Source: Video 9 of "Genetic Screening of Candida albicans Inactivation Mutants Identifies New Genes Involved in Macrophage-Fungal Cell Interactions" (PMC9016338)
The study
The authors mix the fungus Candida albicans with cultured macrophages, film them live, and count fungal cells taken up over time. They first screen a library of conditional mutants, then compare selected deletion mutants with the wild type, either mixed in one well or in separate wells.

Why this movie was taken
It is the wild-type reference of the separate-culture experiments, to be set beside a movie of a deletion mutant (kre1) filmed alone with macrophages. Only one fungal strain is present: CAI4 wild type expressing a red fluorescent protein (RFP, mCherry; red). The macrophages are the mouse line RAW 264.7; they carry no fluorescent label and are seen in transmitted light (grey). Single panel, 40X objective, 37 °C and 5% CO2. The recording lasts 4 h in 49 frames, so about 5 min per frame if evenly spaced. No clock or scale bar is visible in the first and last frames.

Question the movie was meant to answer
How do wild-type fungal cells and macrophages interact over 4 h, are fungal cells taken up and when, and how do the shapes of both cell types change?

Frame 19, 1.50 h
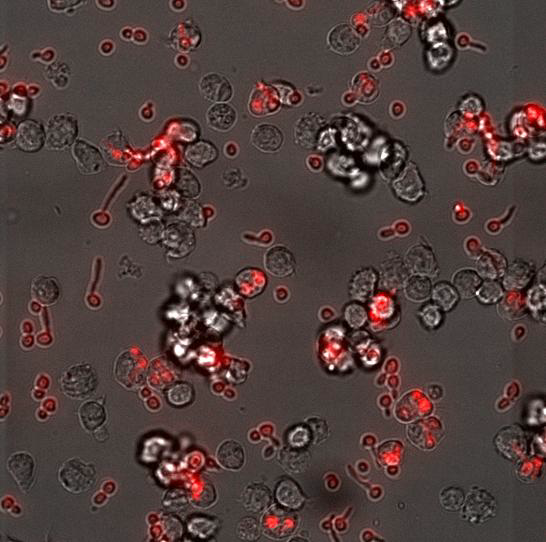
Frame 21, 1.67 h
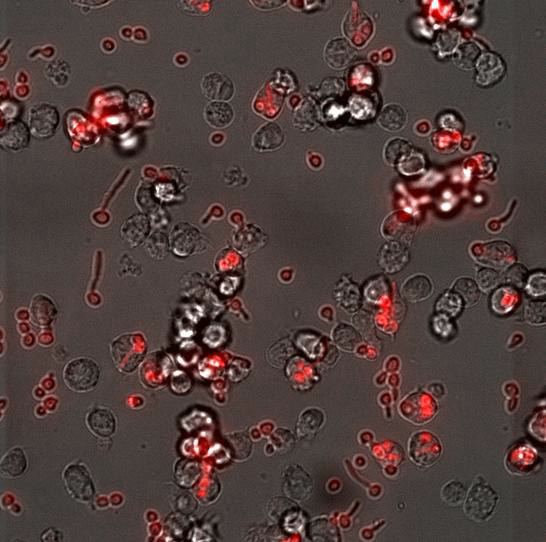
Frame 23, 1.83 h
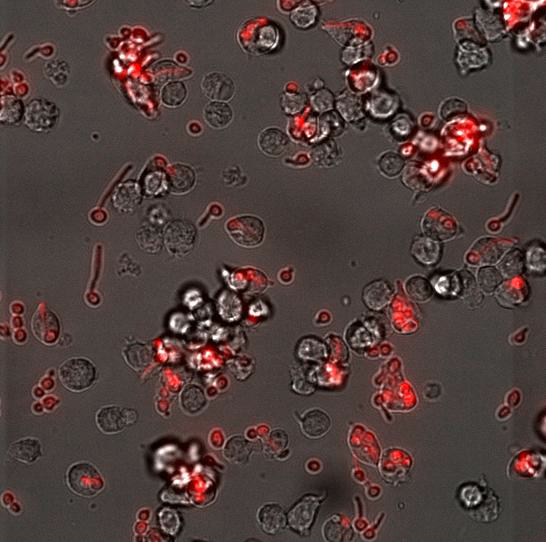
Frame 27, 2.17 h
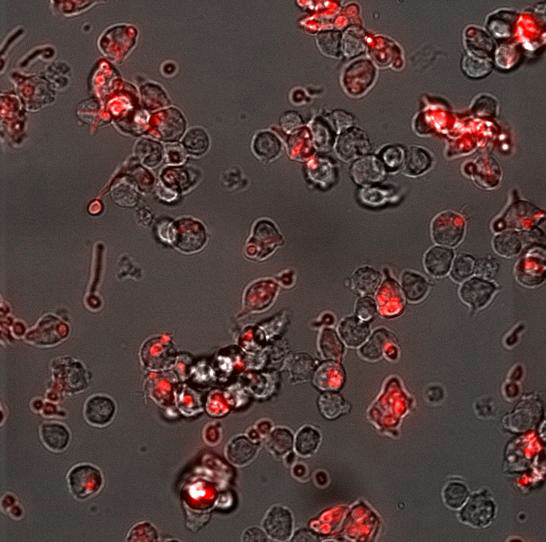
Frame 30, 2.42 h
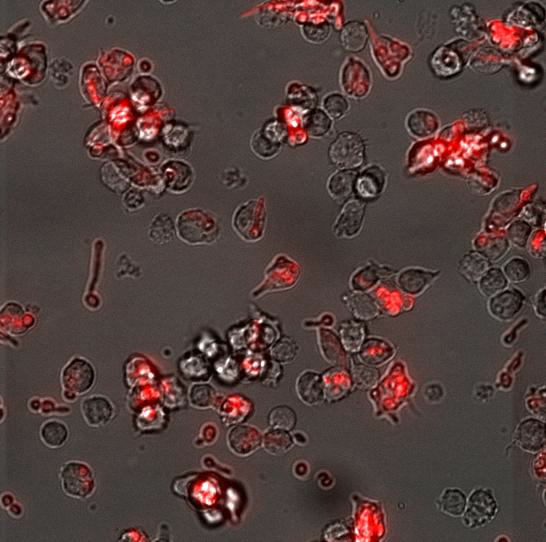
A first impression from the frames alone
A fungus gripped by two macrophages stays uneaten far longer than one met by a single macrophage. Seen: two macrophages flank a short fungal chain from about 1.58 h, and the chain stays largely exposed until about 2.33 h, whereas single macrophages enclosed budded or germinated fungi in about 10-15 min. At lower left another fungus is swung and drawn between two or three macrophages from about 2.6 h without clear completion. Inference: rival phagocytic cups on one target may block each other from closing, so crowding could protect a fungus. Chain length and branching are an alternative cause.

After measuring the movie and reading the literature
Two macrophages share one fungus piece by piece
A small Candida chain touched by two macrophages stayed partly outside for about 50 minutes before each took a part, but single macrophages were sometimes as slow to finish their first 25-30 minutes, so the movies do not show that two macrophages block each other.

The deciding test, enclosure time for matched fungi with one or two macrophages, cannot be made here. All four two-macrophage targets I scored were compound, the events were hand-picked, and enclosure is judged in 2D without a membrane label.

The scene itself is real. Below the central clump a branched C. albicans unit is met by a macrophage on each side at frame 20. The right one covers the germ tube in 10-15 min. The left one touches on and off for about 40 min and then takes in the two yeasts in frames 28-30. The yeast pair holds still to frame 29 and then moves about 20 pixels into the left cell, while a reference pair stays put.

The contrast with single macrophages does not hold as stated. Of seven single-macrophage targets, two or three were enclosed in about 10-25 min, but four took 25 min or more or were still unfinished then, one of them ambiguous. Of four two-macrophage targets, one was enclosed 20-25 min after the second macrophage arrived (Video 7), and three took about 45-55 min. That direction agrees with the first reader, but it is confounded by target shape. All four ended divided between the two macrophages, including the lower-left fungus reported as unfinished, which was in by frames 41-42.

My reading, at about 60%, is partial uptake followed by sharing: a macrophage covers one lobe, pauses at the next yeast, neck or branch, and a neighbour takes the rest. Shape cannot be the whole cause, because two germ-tube cells met by one macrophage were also slow (Video 7; Video 12). Chance differences in engagement are the main rival (25%). Mutual blocking is not excluded (12%), and the left macrophage's delay would fit it.

The kind of event is known. PMC3022777 describes stalling at the neck of budded yeast and cites two macrophages pulling on one erythrocyte. PMC3305454 times C. albicans engulfment and notes a slowly engulfed cell passing to a neighbour. PMC5897098 describes stable partial uptake of hyphae. What remains as possibly new is small: filmed sharing of one C. albicans unit, and one tether of about 2.5 h in the kre1 movie (Video 8).

The source paper's figure of this experiment, Supplementary Figure 2, and Figure 5 give field-level uptake only. The text passages read do not mention shared targets.

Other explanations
1. Two cups block each other (first reader), about 12% as a real delay. For: 3 of 4 two-macrophage targets took 45 min or more; left macrophage delayed about 40 min; Video 8 shows an exposed bridge in frames 16-26. Against: single macrophages slow in 4 of 7; Video 7 cleared in 20-25 min; the second cell finished the focal uptake.

2. The left macrophage simply did not engage until frame 28, or slow engagement varies by chance from cell to cell: about 25%. For: contact gaps at frames 24 and 26; simple targets range from 10 to 30 min. Against: does not account for the repeated halts at the yeast end.

3. Chain already inside or underneath a cell: about 3%. Against: sharp rims outside both outlines in frames 20-28, then a 20 px shift into the left cell. No z-stack to exclude it.

4. Stage drift or repeated frames: under 2%. Frame-to-frame correlation in a check gave some 10-20 px shifts, but cells move and the stationary reference pair does not, so these are not stage jumps.

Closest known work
Nearest: PMC3022777 (opened by keyword). Same: phagocytes stall at the neck of a two-lobed yeast, and it cites pairs of macrophages pulling one erythrocyte. Differs: Dictyostelium and S. cerevisiae; I did not open the cited erythrocyte paper.

PMC3305454 (opened). Same: timed C. albicans engulfment (means 5.5-9.8 min by orientation), effects of length over 20 um, and delayed engulfment ending in detachment and uptake by a neighbour. Differs: passages read do not treat two macrophages on one target.

PMC5897098 (opened by keyword): hyphae partly internalized with an actin cuff; no match for two or several macrophages.

PMC8053999 and PMC3809565, opened by keyword: no matching passage. PMC3430864: title and abstract only, partial engulfment.

Left as new: only the filmed instances of two macrophages dividing one C. albicans unit (4 scored) and one long tether. Keyword searches cannot show that this is unreported.

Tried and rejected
Not runnable: shape-matched comparison, membrane or actin readout, 3D. Automated measurement was limited to one centroid track. A statistical test of 4 against 7 hand-picked events was not made because shapes, strains, macrophage types and end points differ. Rejected as unsupported: that single macrophages finish in 10-15 min (2 or 3 of 7) and that the lower-left fungus stays unfinished (it was in by frames 41-42). Also dropped: my earlier wording that target shape alone sets the pace, since two germ-tube cells met by one macrophage were slow. Three searches found no report of macrophages slowing each other on one fungus.

